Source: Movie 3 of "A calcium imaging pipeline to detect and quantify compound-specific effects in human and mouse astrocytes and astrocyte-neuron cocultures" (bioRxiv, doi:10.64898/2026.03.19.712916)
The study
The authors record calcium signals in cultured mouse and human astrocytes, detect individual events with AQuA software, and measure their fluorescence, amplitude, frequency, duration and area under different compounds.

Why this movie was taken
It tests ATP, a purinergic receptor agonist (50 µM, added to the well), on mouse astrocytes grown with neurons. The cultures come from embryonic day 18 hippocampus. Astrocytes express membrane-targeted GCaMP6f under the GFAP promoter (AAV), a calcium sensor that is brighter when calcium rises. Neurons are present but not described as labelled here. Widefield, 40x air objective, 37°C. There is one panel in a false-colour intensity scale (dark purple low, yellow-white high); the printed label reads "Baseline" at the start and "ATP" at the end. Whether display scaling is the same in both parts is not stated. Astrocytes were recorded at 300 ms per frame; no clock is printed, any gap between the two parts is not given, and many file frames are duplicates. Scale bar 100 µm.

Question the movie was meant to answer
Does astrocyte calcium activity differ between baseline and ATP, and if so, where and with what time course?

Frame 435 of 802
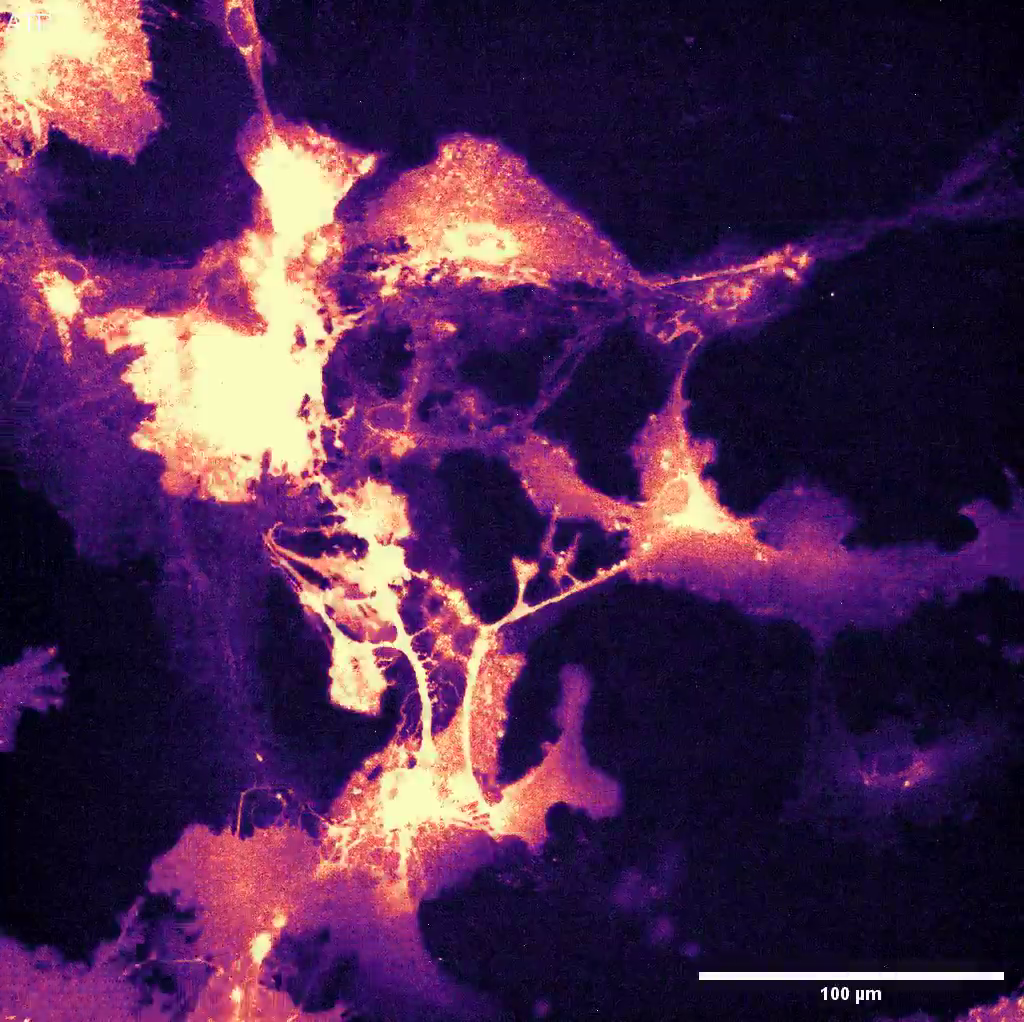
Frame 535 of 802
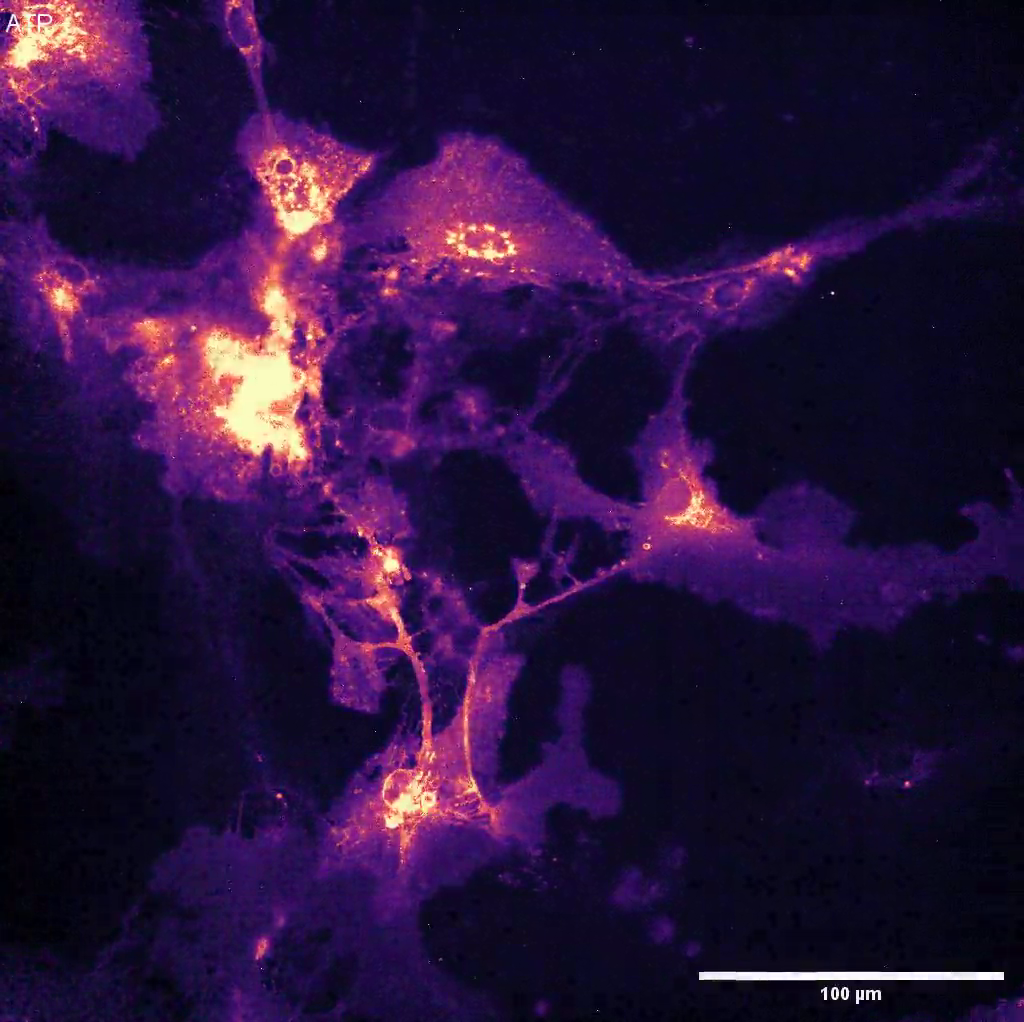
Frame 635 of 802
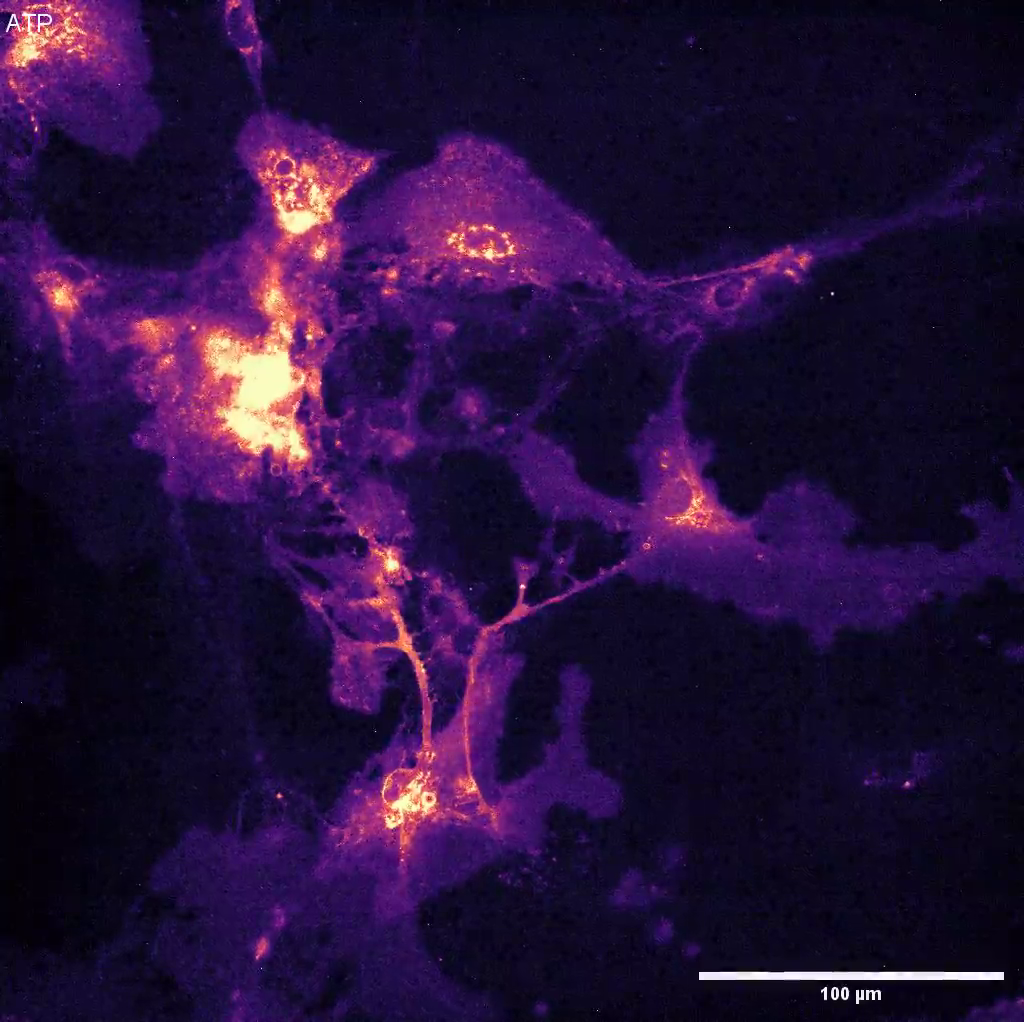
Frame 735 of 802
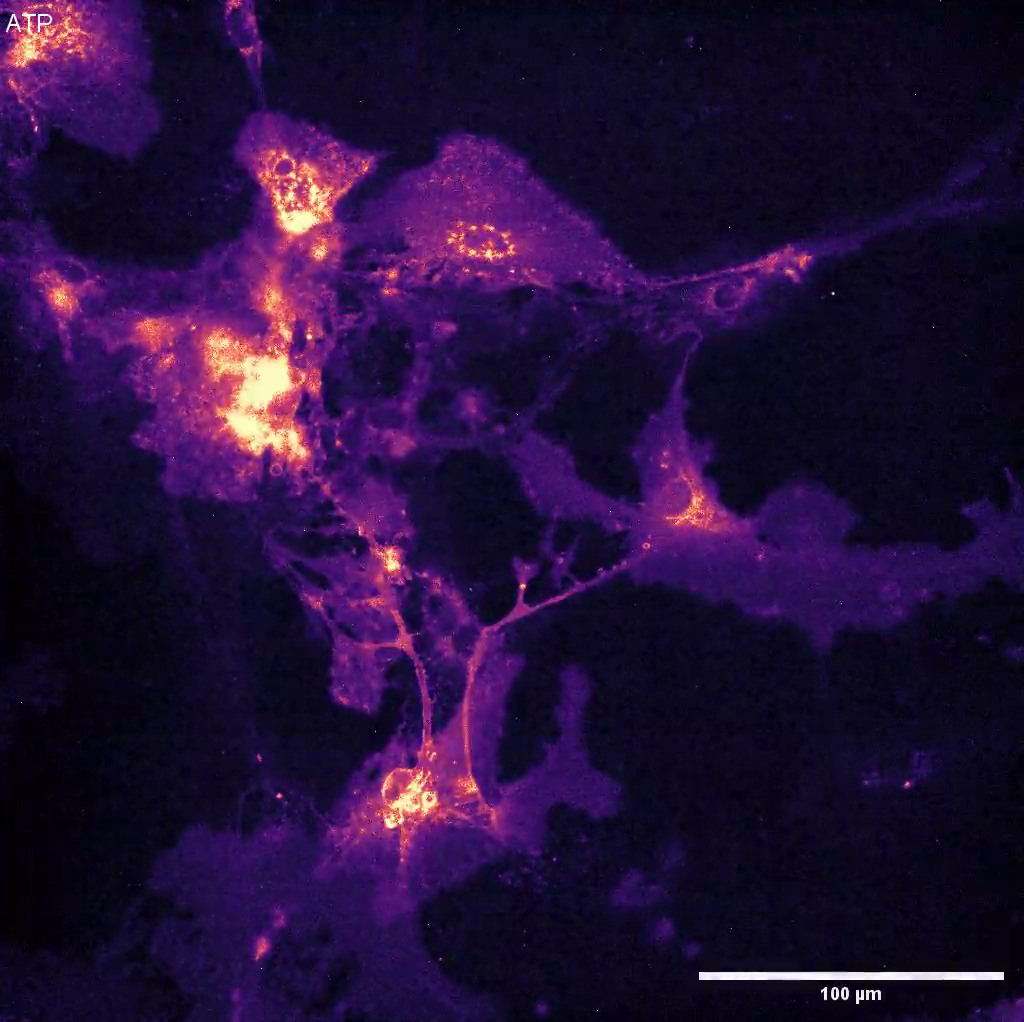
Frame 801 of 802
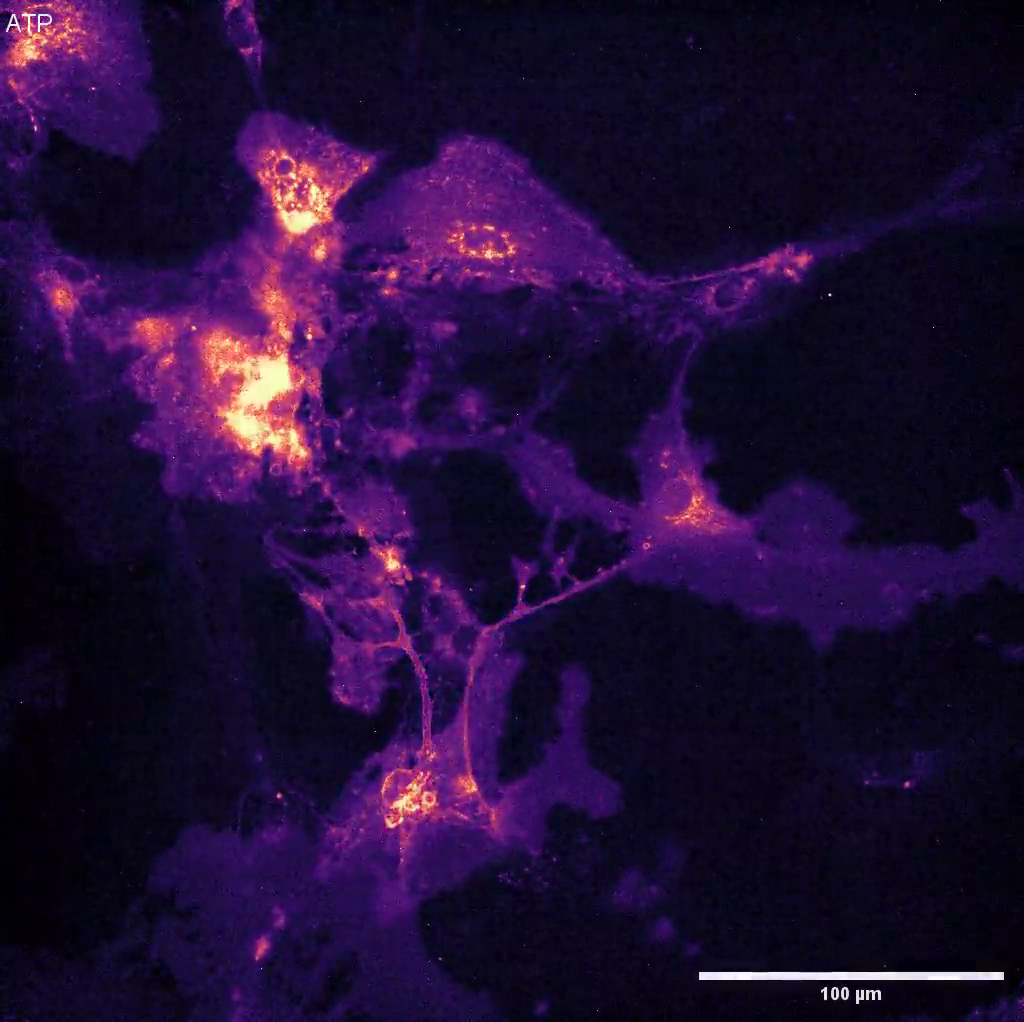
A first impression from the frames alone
After the ATP transient, a few neighbouring astrocyte compartments become rapid oscillators with separate beats. Seen: once the network transient has mostly decayed, the connecting process rises and falls repeatedly to the end (bright at 549, 641, 709 and 778; dim at 572, 686, 755 and 801). My notes count about 17 peaks in the process between 601 and 801, about 13 in the perinuclear region and about 18 in the cluster extension. At baseline these sites gave isolated events. Established: IP3-receptor release with inactivation and store refilling can oscillate at intermediate IP3. Inference: residual ATP leaves some compartments in the oscillatory range while adjoining lamellae stay out of it, so one dose gives quiet and oscillating domains within connected cells. Pooled event frequency would blur this split.

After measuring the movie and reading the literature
After ATP, some astrocyte patches keep pulsing
In the one ATP movie of mouse astrocytes grown with neurons, after the whole group lit up once, a few small patches (a process and neighbouring part of a cell body, a short side strand, and a bright cluster) kept pulsing until near or at the end of recording, while most places that had fired spontaneously before ATP went quiet.

First, what is missing: there is one coculture ATP recording, no vehicle, washout or blocker, and none of the three other ATP movies repeats the effect. Cause and mechanism are therefore untested.

What is seen is clear. When ATP arrives the whole astrocyte group brightens and dims. A few small domains then keep pulsing: the process above the lower cell, that cell's perinuclear zone and right side, a short side strand, and the bright cluster. On one mask of 1714 blocks, none carried eight or more strong peaks per window before ATP; 29 and then 23 did afterwards, and fixed thresholds agree. Fluctuations at the named sites are about 3 to 18 times the quiet baseline, while blank field and two broad sheets are flatter than before. The field does not drift. Peak counts in frames 601-801 (15-17 process, 11 perinuclear, 14 cluster extension) are near the reader's.

Corrections. Pulsing starts earlier, around frames 450-500. It is rhythmic at 6 of 7 sites early, without correction for multiple tests, but at only 3 of 7 late, so "oscillators" is too strong for the end. "Separate beats" holds between cluster and lower group (0 of 12 pairs linked); within the lower group 11 of 15 pairs are linked. Cell borders are not visible, so a split within connected cells is not shown.

The same field also loses activity: of 729 blocks active at baseline, 574 have no event in the tail and 97 have more. In the monoculture movie the large spontaneous events likewise stop in the sampled regions, without trains.

The favoured explanation is P2Y/IP3 store release repeating in domains left in a suitable range as the response decays. Neuronal drive, solution addition, calcium entry and stressed cells remain open. The period, about 3.5-5.5 s, rests on inferring 0.3 s per file frame.

The paper shows this field in Fig. 4A and plots pooled tails in Fig. 4B and 4E; Fig. 1B treatment traces are rippled. It analyses only the first 30 s after ATP and no oscillation is described in the passages read. The nearest paper opened, PMC5660282, already reports multi-peak ATP responses favouring fine processes and differing within a cell. New here is the long, patchy train after one well-wide dose beside silenced neighbours. This is a well-resolved single example of a known behaviour; its practical lesson is that a 30 s window misses it.

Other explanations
1. Lamp, focus, drift, compression: rejected (0.03). Blank field and sheets are flat, drift <=0.04 px. 
2. Ordinary spontaneous activity continuing: unlikely (0.05); 0 versus 23-29 of 1714 blocks on the same mask, also with fixed thresholds. 
3. Solution addition (shear, endogenous ATP): open (0.2); no vehicle movie. 
4. Neuronal drive: open (0.15). For: seen in the coculture movie, not in monoculture Movie 2. Against: domains are not in phase, and the paper describes neurons as mainly synchronous. Neurons are not labelled here. 
5. Calcium entry, or stressed cells in the bright clump: open (0.15); the process and lower cell also pulse, so the clump alone is not enough. 
Rivals 3-5 overlap with the favoured mechanism and do not sum with it.

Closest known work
NEAREST OPENED: PMC5660282 (Taheri et al. 2017, passages). Same: ATP gives repetitive multi-peak calcium more often in finer astrocyte processes than somas, and parts of one cell differ; IP3 model. Differs: brief focal pulses in cortical slice. Left as new: after one well-wide dose in coculture, trains lasting over a minute (inferred clock) in a few small domains, no detectable phase relation between the two main groups, with most baseline-active blocks silent. 
PMC8037646 (passages): synchronous astrocyte wave, later non-synchronised oscillations at 0.66 vs 0.19 events/min/cell. Differs: in vivo, spreading depolarization, between cells, minutes later, far slower. 
PMC5601250 (passages): ATP in human astrocytes via P2Y; oscillation only in a reference title. 
PMC7957061 (not opened, search text only): model of rhythmic calcium in thin processes. 
From memory, untested and probably closer: 1990s work by Yagodin, Holtzclaw and Russell on agonist-evoked loci in cultured astrocytes.

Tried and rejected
Lamp, drift, focus, shot noise, repeated frames. Changing block mask between conditions (3254 baseline vs 1832 tail blocks) as the cause of the difference: rejected with one common mask and fixed thresholds. Movie 2 repeat: at a permissive 6% on small blocks, 52 tail blocks with >=8 peaks versus 18-19 at baseline; 0 with >=8 on larger blocks and at 10-15%, so treated as noise, though 9 versus 2-3 larger blocks with >=6 at 6% leaves weak late rippling possible. Movie 5 multi-peak blocks precede ATP. A wave travelling along the process: kymograph bands look near-simultaneous at this sampling. The first drift result of exactly zero was distrusted because of the fixed overlay and redone on a crop.

